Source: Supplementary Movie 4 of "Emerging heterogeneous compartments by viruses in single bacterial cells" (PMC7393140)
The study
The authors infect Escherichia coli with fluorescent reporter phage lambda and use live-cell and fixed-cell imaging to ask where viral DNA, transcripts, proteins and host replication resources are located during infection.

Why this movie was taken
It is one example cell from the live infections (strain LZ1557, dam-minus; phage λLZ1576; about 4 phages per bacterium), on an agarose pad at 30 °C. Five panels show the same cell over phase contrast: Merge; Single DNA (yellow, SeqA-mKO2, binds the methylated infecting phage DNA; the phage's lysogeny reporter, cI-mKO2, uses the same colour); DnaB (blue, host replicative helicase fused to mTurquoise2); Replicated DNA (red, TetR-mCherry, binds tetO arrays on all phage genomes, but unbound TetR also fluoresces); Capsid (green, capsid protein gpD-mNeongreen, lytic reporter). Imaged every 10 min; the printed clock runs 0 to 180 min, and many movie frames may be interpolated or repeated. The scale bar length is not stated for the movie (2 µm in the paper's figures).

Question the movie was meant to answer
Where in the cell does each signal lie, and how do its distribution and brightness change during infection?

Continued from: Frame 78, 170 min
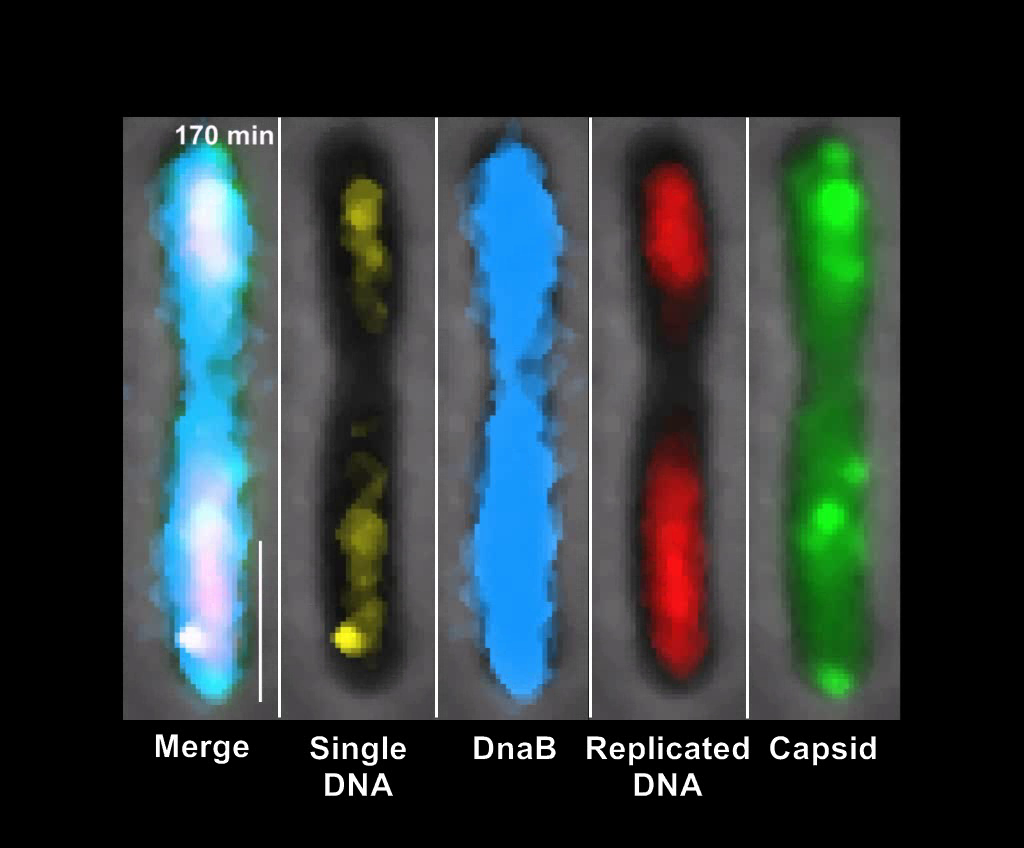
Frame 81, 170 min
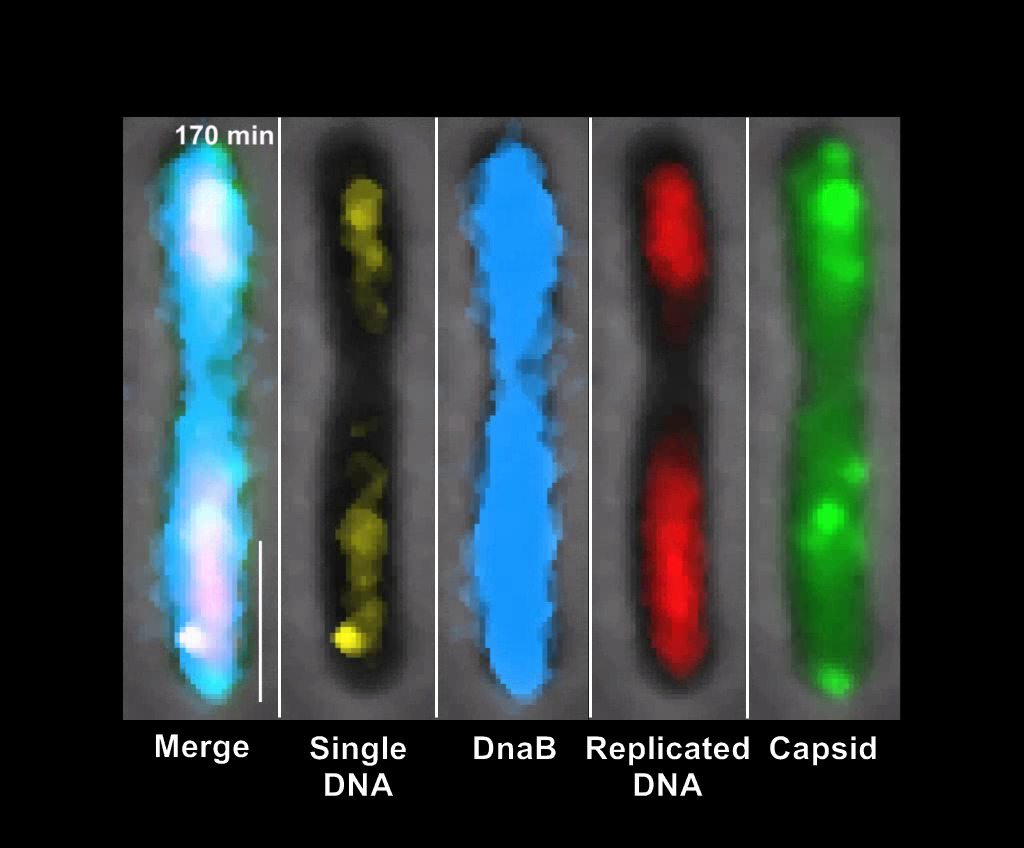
The infected cell shows no new step, because the same 170 min image is held on screen. The unmoved gpD spots and intact outline therefore add nothing on how long the capsid clusters last or when the host will lyse.

The held image does show gpD spots at both old-pole tips, just beyond the ends of the TetR pools, while the brightest gpD spot in each half overlaps its pool. In uninfected E. coli, large protein aggregates are confined to poles by the crowded, DNA-filled interior (PMC3636022), so the tip spots could be excluded gpD aggregates or stored heads. The inner spots are better candidates for heads near DNA to package; the same group has proposed that gpD foci in lytic cells are assembly centres (PMC5303824), though gpD alone cannot show packaging.

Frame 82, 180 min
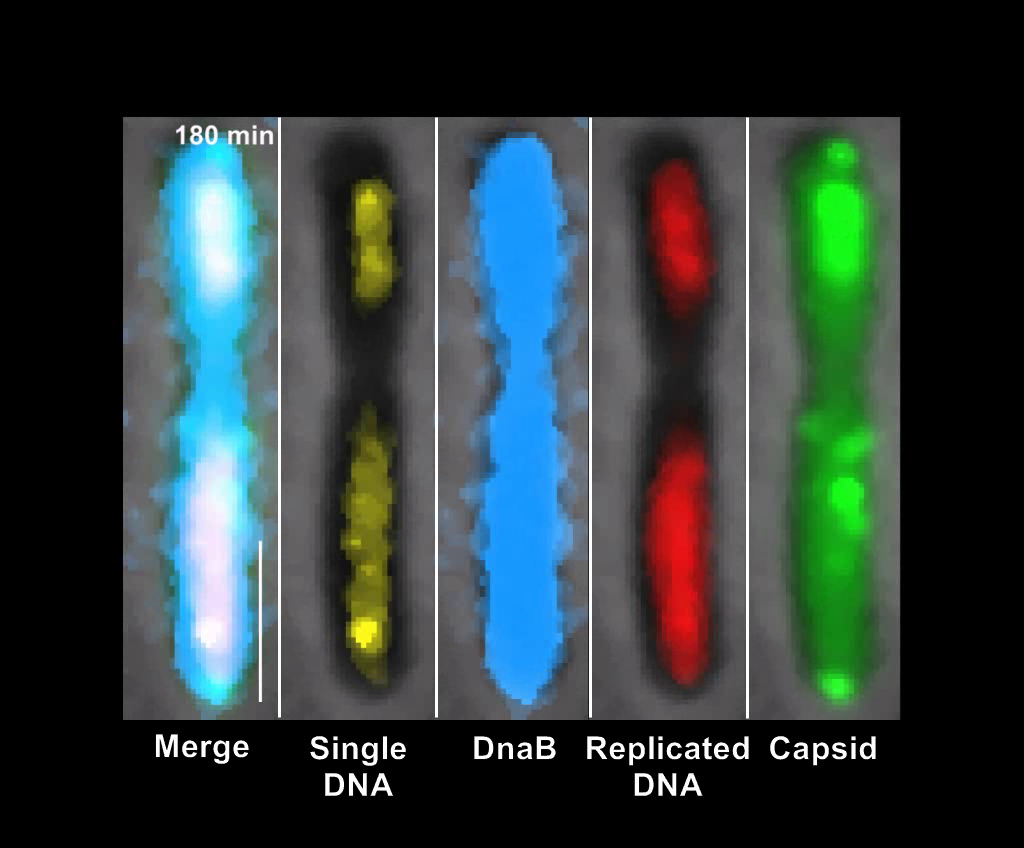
Capsid protein is strikingly rearranged in the formerly lagging half: the bright gpD spot becomes a long mass filling much of the TetR zone, while TetR there loses about a tenth of its signal and nearly a third of its strong area. Measured gpD rises by about a fifth in both halves, much as in the previous step, so protein gathering explains the change at least as well as a burst of expression, although display saturation hides the mass's true brightness. Heads may be accumulating around the DNA they package, and packaging could hide tetO sites from TetR, but aggregation or a focus change could look similar. Simple bleaching is less likely, because TetR grows by about a tenth in the other half.

In that other half, gpD gathers in patches by one cell edge and toward the constriction, so its inner clusters are being rearranged. The gpD spots at both pole tips have now lasted through four images, faint in the first, supporting stable polar accumulation.

The mKO2 signal nearly doubles and becomes more continuous along this half's DNA pool, and rises in the first half despite dimmer TetR. That argues against mCherry spillover. Weak SeqA binding along the λ DNA and the lysogeny reporter both remain possible: in a lysogenic cell of the same strain, mKO2 is also rising by this time, still patchy but spread more widely. The bright focus stays near the old pole. DnaB remains saturated, with a strong glow outside the cell, and the cell ends the movie unlysed.

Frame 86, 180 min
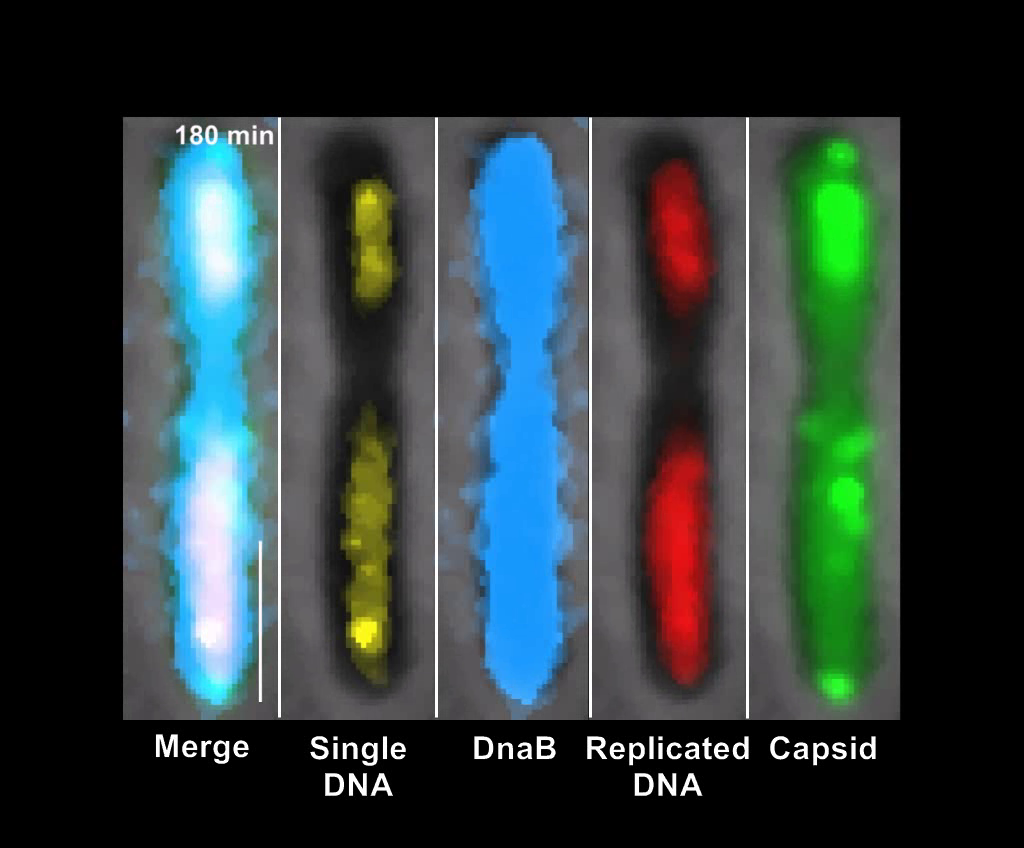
The infected cell shows no new step, because the final 180 min image is held on screen. Its unchanged capsid masses and intact outline add nothing about how long the clusters last or when lysis would come.

The held image does show where the infection has reached. Each half keeps its own TetR pool of λ DNA, with almost none at the constriction, so phage copying has stayed local to each half. Capsid protein relates to the two pools differently: one long gpD mass overlaps much of the smaller, dimmer pool, whereas beside the brighter pool gpD sits mostly at one edge and its inner end. The halves may therefore be at different stages of assembly, though gpD cannot separate filled heads from aggregates. The DnaB channel is saturated inside the cell and glows outside it, so it cannot show whether helicase is still enriched at either pool or truly raised across the cell.

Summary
Phage λ turned a dividing E. coli into two local DNA factories. SeqA first marked infecting genomes at both old poles (0 min), while DnaB was dim and patchy and mostly unbound TetR filled the cell. At 30 min DnaB gathered at both SeqA foci and TetR formed its first focus at one pole. This probably reflects helicase recruitment and early copying. By 100 min each half held a strong TetR pool with DnaB massed inside it. DnaB often peaked beside SeqA, as expected if it worked mainly on unmethylated copies. Capsid protein gpD became barely detectable at 100 min and was unmistakable by 120 min, so replication preceded detectable late expression. From 130 min gpD rose in both halves and clustered; by 180 min one half held a long gpD mass over its DNA pool. DnaB signal looked cell-wide late, but rising background makes that unreliable. Neither half lysed, and late mKO2 along the DNA left cI expression unresolved.

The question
The movie answers this partly: clearly for broad locations, less well for amounts. SeqA starts at the poles (0 and 30 min), but later foci move, split and merge. DnaB goes from patchy to phage-associated (30 and 100 min). Its later spread (150 to 180 min) is saturated, and in uninfected cells of this strain the same channel brightens across the whole field without the cells gaining over background. TetR goes from diffuse to one focus (30 min), then to two pools separated by the constriction (100 to 180 min). gpD goes from absent to diffuse plus clusters, both inside and outside those pools (160 and 180 min). One cell sampled every 10 min cannot track individual genomes or distinguish heads from aggregates. Late mKO2 could be weak SeqA binding or the lysogeny reporter; in this group's earlier phages that reporter was made separately from CI (PMC5303824), so it would not be expected to outline operators.

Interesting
1. The host lengthens by about 55%, yet its early constriction never visibly completes (0 to 180 min). Phage infection may stall division; λ Kil disrupts FtsZ rings, including during lytic induction (PMC3961180). A stall is likely but the cause uncertain: a lysogenic cell of the same dam-minus strain also took about 130 min from visible constriction to separation, whereas a non-lytic cell of another strain took about 30 min. Test uninfected constricting siblings and a kil mutant, with labelled FtsZ; photobleach one half to see whether cytoplasm is shared.

2. TetR at the constriction falls by over 90% by 100 min as its pools form. Phage tetO sites may titrate free TetR, so brightness would stop tracking copy number. I am fairly confident that bleaching and dilution alone are not enough, because TetR dims only about a third by then in uninfected cells and stays spread through the lysogenic cell. Vary TetR levels and count genomes by DNA FISH or qPCR.

3. gpD spots occupy both pole tips, beyond the DNA pools, in the last four time points (faint at 150 min). They could be stored heads or aggregates excluded by DNA. Their presence is clear, their identity a guess. Use correlative electron microscopy, or compare with a packaging mutant.

